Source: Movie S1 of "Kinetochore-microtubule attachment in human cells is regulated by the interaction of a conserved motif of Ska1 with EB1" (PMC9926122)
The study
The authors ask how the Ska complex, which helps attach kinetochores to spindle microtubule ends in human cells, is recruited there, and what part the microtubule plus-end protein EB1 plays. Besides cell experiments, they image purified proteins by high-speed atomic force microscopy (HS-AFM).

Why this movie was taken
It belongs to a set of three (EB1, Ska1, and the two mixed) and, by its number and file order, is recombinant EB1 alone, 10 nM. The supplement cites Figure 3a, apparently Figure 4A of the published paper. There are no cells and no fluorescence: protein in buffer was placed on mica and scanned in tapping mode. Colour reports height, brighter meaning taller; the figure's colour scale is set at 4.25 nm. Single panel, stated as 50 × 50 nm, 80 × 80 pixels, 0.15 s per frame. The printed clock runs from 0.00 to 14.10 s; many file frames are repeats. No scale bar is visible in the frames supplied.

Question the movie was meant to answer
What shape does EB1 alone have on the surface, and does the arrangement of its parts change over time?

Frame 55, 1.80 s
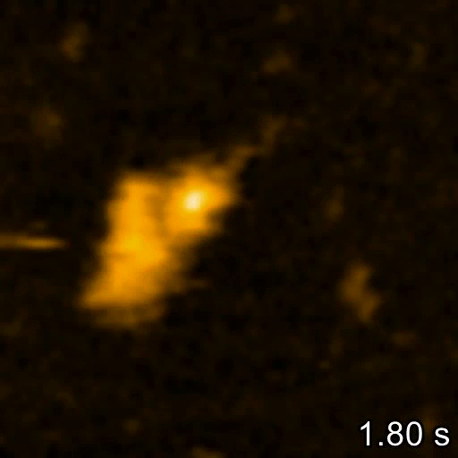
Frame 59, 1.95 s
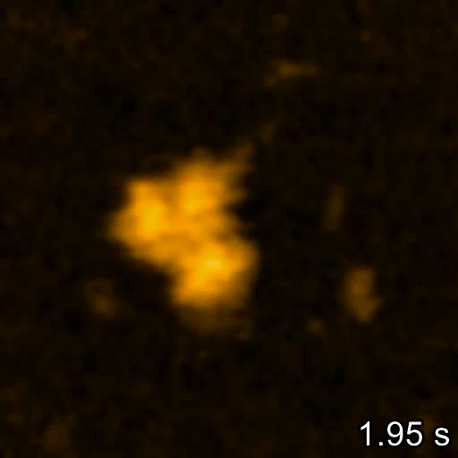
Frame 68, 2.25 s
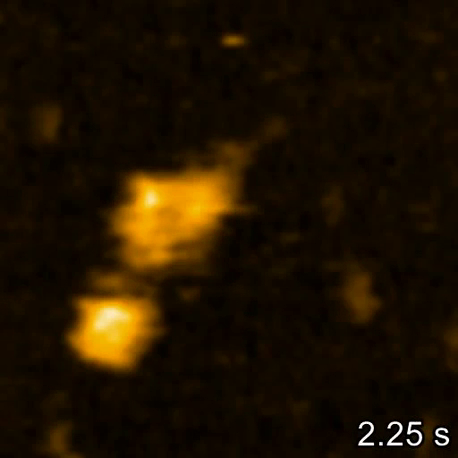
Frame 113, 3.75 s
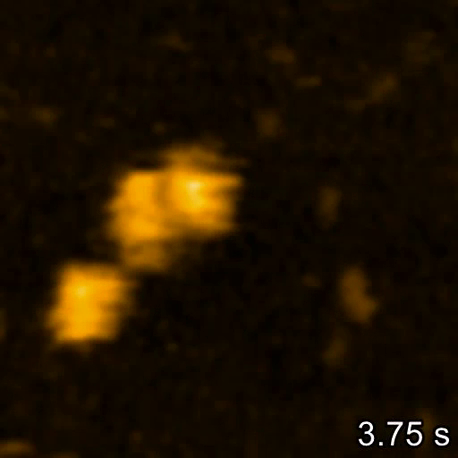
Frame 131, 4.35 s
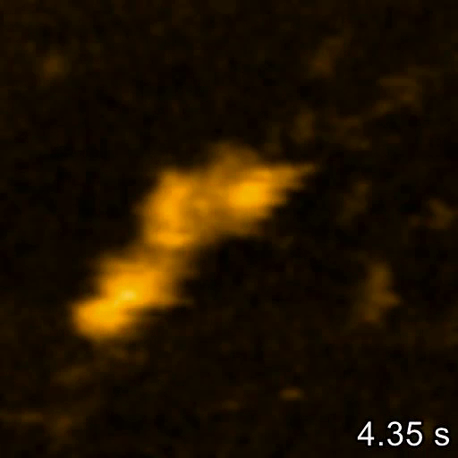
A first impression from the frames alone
The strand off the block ends on a surface-fixed patch that keeps its place for about 13 s, so the block may be tethered to it. Seen: a thin low strand, or just a spot, leaves the block's outer corner at 1.20-3.60 s, 6.15-7.05 s and 12.00-12.75 s, and a spot remains at 14.10 s. By my approximate reading of the contact sheets, the outer spot keeps nearly the same offset from the low reference feature (about 9 nm one way and 18 nm the other, within about 1 nm) despite several nm of drift. Notes 13-14 read late strands as loose material, but loose material should wander and this spot does not. Inference: it is either a fixed surface deposit beside which the block happens to lie, or a disordered EB1 segment (tail or linker) pinned to mica at one point. A pin would limit where the block can go.

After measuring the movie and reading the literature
Thin "tether" beside EB1 is probably surface debris
A faint spot beside a single EB1 molecule does stay fixed to the mica for 14 seconds, but so do at least seven other specks in the same view, so it is probably ordinary surface debris and there is no evidence that it tethers the molecule.

What cannot be tested comes first: this is one molecule in one movie, present in every scan, with no bare-mica control and no tail-deleted EB1. What is seen is firm; what causes it is inferred.

The movie shows one EB1 dimer on mica: a two-lobed block and a mobile third lobe. The first reader noticed a faint strand from the block's outer corner to a spot that seemed fixed, and asked whether the block is tethered.

The geometry is right. After registering 95 distinct scans on the low background, the spot appears in 77% of them and holds its place within about 0.24 nm, against about 0.5 nm relative to the block, while the field shifts by 12.5 x 7.9 nm. Its offset from the bright landmark, 9.4 by 17.6 nm, matches the reader's estimate. A low ridge between block and spot is also real, measurable in 79 of 89 usable scans, though it joins the two fully in only 27 of 93.

The tether is not supported. Seven other specks in the same field are comparably fixed and persistent, and at that density one or more would lie this near the block by chance 68% of the time. Two blurred specks reproduce the ridge's middle within the spread of blur shapes: 11.8 units observed, 8.2 to 18.4 modelled with three references. The ridge does not swing with the block corner (slope -0.06, n = 79), and the block's distance to the spot shows no cutoff of its own.

Some results cut the other way. The swing test is weak: a synthetic attached strand gave 0.19-0.21, with overlapping intervals. The ridge's inner end moves partly with the block in 68 scans (slopes 0.24 and 0.33), so it may be a bump on the protein and not a second speck; masking may contribute. The sharpest blur shape leaves a small excess. The spot itself has weak correlations with the block, far below full following.

Biologically, the outer lobe is the one the authors label EB1-N; long disordered segments are not expected to leave outward from it (established knowledge). Free disordered regions on mica are described as fast moving.

The other two movies lack landmarks for the same test. The paper's Fig. 4A shows the specks without comment. I read the spot as an ordinary speck (about 85%) and the strand as blur between neighbours (about 65%); a pinned EB1 segment is possible (about 12%). Faint strands here should be checked against the speck map before being called linkers.

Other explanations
1. A disordered EB1 segment or tag pinned to mica at the spot (about 12%). For: low height; ridge aimed at the block; inner end moving partly with the block; a pinned end would be fixed too. Against: no swing with the corner (weak test); the gap (2.8-7.2 nm, n = 93) shows no special upper cutoff, skew -0.18 against -0.55 to -1.18 for four unrelated specks; block steps are no smaller with the ridge bright (57 of 93 scans) than faint, 0.44 against 0.39 nm. The paper labels the outer lobe EB1-N; the linkers run inward and the acidic tails leave EB1-C, so no long free segment is expected there (established knowledge plus inference). Free disordered regions on mica are described as fast moving.
2. A short bump on the block itself pointing at an unrelated speck (about 15%; compatible with part 1 of the explanation). For: a check. Against: the patch remains 2-3 nm beyond the block edge in 8 of 8 scans.
3. A second molecule or fragment adsorbed beside EB1 (about 7%): not separable from a speck by these data.
4. Registration bias (about 1%): the spot helped define the frame, but offsets to two other landmarks are equally stable.
5. Scan-line streaks (about 2%): those run along x and last one scan; this feature is oblique and recurs.
Rivals overlap, so the figures need not add to 100%.

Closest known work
PMC9926122 (source; opened): same movie; reports the internal linkers, not the outer strand or specks.
PMC9776203 (opened, passages): nearest known work. HS-AFM review of disordered proteins: fully disordered regions about 0.5 nm high, weakly attached to bare mica and moving fast, with folded domains as anchors. Same technique and surface; the feature here is immobile, as a deposit would be.
PMC7496922 (listing only): tip effects in single-molecule HS-AFM; not EB1.
Six searches listed no other EB1 HS-AFM paper. What is left as new: only that this movie's field contains surface-fixed specks close to the protein, a caution with no new biology.

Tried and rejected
Corrected on review: the first version said 'at least eight' and 'about ten' other fixed specks; a check measures seven away from the block, and four more in the density estimate were picked by eye. It also called the strand's root a fixed speck; a check leaves that undecided.
Tracking the bright low feature alone was biased at the frame edge, so whole-background registration was used. A check gave no output and was rewritten; a check stopped on a type error and its remaining tests were rerun in a check. Heights were not converted to nm (uncalibrated colour map). Whether the spot predates the molecule cannot be tested.

